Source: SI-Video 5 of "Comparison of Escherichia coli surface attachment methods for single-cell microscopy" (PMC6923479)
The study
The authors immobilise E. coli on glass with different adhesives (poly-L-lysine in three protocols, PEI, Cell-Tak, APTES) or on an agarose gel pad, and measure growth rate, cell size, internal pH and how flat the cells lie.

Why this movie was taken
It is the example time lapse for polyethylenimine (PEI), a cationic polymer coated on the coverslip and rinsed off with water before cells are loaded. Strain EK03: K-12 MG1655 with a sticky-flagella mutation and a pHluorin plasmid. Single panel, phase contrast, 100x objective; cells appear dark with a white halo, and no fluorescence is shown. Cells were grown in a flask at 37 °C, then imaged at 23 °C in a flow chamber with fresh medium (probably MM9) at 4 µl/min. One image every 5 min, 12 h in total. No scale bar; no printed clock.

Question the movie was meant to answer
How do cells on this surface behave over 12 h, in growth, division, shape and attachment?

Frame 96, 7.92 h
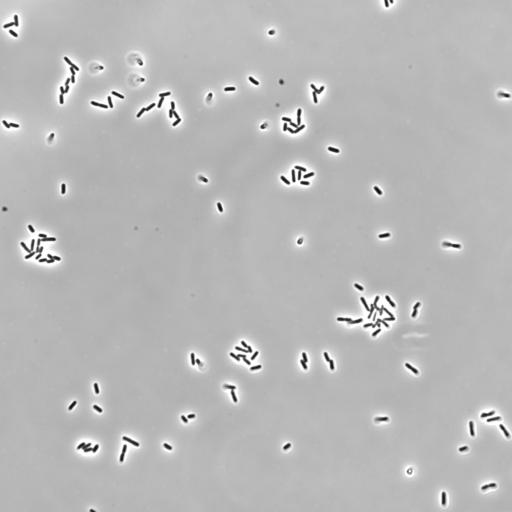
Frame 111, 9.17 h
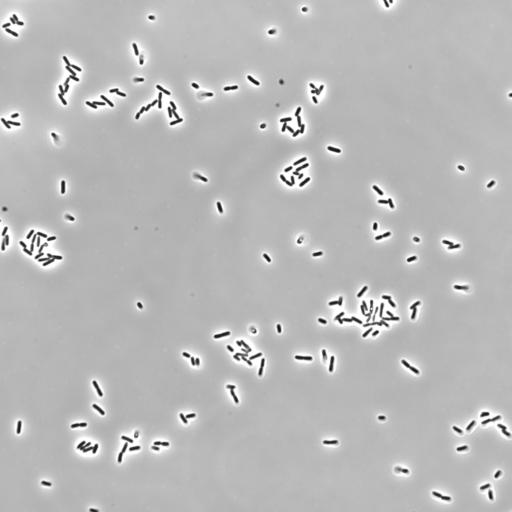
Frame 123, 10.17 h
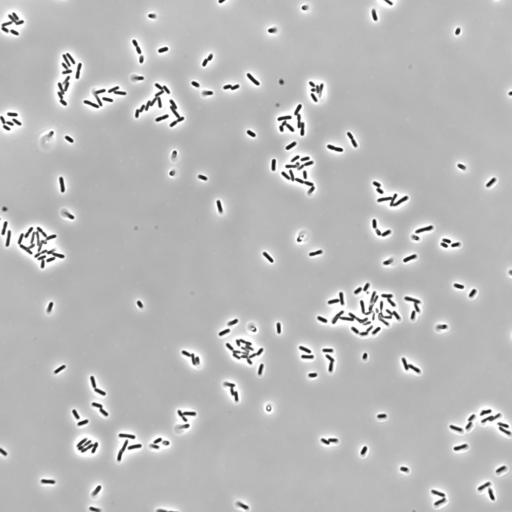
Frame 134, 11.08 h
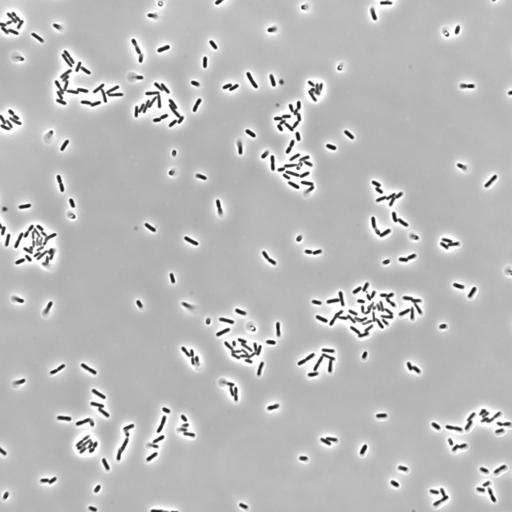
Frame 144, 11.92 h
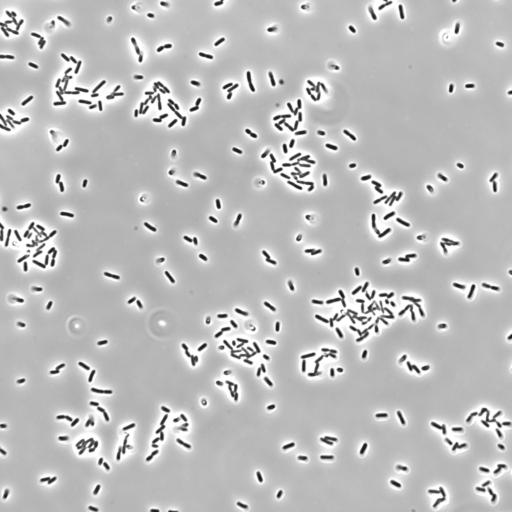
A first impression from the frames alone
The leaky adhesive works like a 'baby machine': pole-held mothers grow, shed the free half at septation and keep the bound half. Seen: the tilted rod left of the upper-middle cluster, there by 6.83 h, lengthens until 9.25 h and is a short flat rod at the same spot by 9.58 h. The centre cell and several half-lifted rods lose their blurred half in the same way. Many newcomers on bare glass look short, near newborn size. Established: membrane-elution methods collect newborn E. coli because bound mothers release one daughter at division. Inference: release is gated by septation, since it cuts the only link between the free half and the anchored pole. Arrivals would then be enriched in newborns, and the movie would contain roughly age-synchronised cells. The background treats adhesion as static and does not mention this.

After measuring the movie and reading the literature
Glued bacteria shed one daughter at division
Some E. coli held to glass by one end lose their free half when they divide, and cells that later land on bare glass are on average shorter than those already there, though where they came from was not traced.

Two tests that the idea needs cannot be run from these files: tracing each newcomer to its parent, and measuring effluent size and synchrony. A third, time from arrival to first division, was inconclusive: median 108 min in 22 of 123 newcomers, heavily censored, with a 210 min population doubling.

What is seen is simple. A rod held by one pole has a free half, and at division it may lose it. The tilted rod beside the upper-middle cluster lengthens, constricts at frames 112-115 and is a short flat rod in frame 116, with a sister-like upright cell about 30 px away. The centre and far-left cells shorten abruptly too, without a visible septum. The right-hand rod lies flat and keeps both daughters. Of 10 automatic half-loss calls about 7 are real, at division length. The same event appears in the four other movies whose montages I viewed, APTES included. Timing at septation is nearly a tautology, since a cell can lose half of itself only then.

The more telling question is who lands. Among flat isolated newcomers 31 of 48 are under 10 px, against 36% of residents at the same time (medians 9.4 and 10.9 px). The three PLL movies agree; MOESM5 agrees weakly with 10 newcomers. On APTES no shortening was detected (n=39), but the main movie does not differ significantly from APTES (p=0.16), so I draw no conclusion about adhesive. A mixture fit makes just under half of the newcomers newborn-like, with wide limits (0.20-0.73), and cannot tell newborns from slightly older cells.

Against the strong form: a fifth of flat newcomers exceed 12 px; whole cells also vanish, 34 calls against 10 half-losses, though with tracking errors; 30 of 123 newcomers leave again; arrivals are not bursty. Nothing supports a synchronised field. That shed newborns seed the newcomers, and that flow pulls them off, are inferences; better sticking of short cells remains possible.

The source paper already notes that a daughter often detaches by flow; Figs 1, 2 and 4 and the full supplement text add no newcomer lengths. Helmstetter described release of the unadhered half and re-attachment. What remains is a modest caution about late arrivals.

The PEI label is probably wrong: file order and the 10-hour APTES movie point to SI-Video 6, Cell-Tak.

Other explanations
1. Foreshortening: contributes to the unfiltered figure but not the sole cause, since the tilt-filtered effect remains (31 of 48 short). Mildly tilted cells may pass the filter. 0.15 as sole cause.
2. Shorter cells land, stick or stay better, whatever their origin: not excluded. The weak absence on APTES cannot rule it out because the difference from the main movie is not significant (p=0.16). 0.25.
3. Whole-cell unbinding feeds the newcomers: 34 'gone' calls in the main movie against 10 half-loss calls, median length rank 0.37. The 34 include cells that moved or re-tilted and transient newcomers, but this speaks against septation as the only gate; 30 of 123 newcomers leave again. It supplies at least some arrivals.
4. Tilting upright instead of shedding: explains some calls in every montage, not the tilted rod.
5. Near-tautology: a cell can lose one half only at division, so timing alone proves little.

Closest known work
Nearest: PMC4373376 (Helmstetter 2015; opened, passages). Same: only the unadhered half is released as a newborn, and 'some newborn cells might reattach'. Differs: effluent from a filter. Left as new: only a length measurement of cells landing on coverslip adhesives.
PMC6923479 (source; opened): states daughter detachment by flow; no arrival lengths.
PMC11263347 (opened, passages): E. coli attachment, detachment and new daughters under flow; focus on growth arrest; newcomer length not in the passages read.
PMC3856045 (not opened; abstract only): single cells leave biofilms into the effluent.

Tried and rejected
Adhesive contrast as support: withdrawn, main against APTES p=0.16. Time to division as age test: inconclusive, does not support newborn age. Clean-division newborn reference: only 2-8 lengths per movie; replaced by automatic remnants (n=45 in the stricter run). First newcomer run gave no output and was rerun. 'div' calls contaminated by neighbours, not used. Gel pad not opened. Visual event counts are my own approximate readings of montages, by one observer.

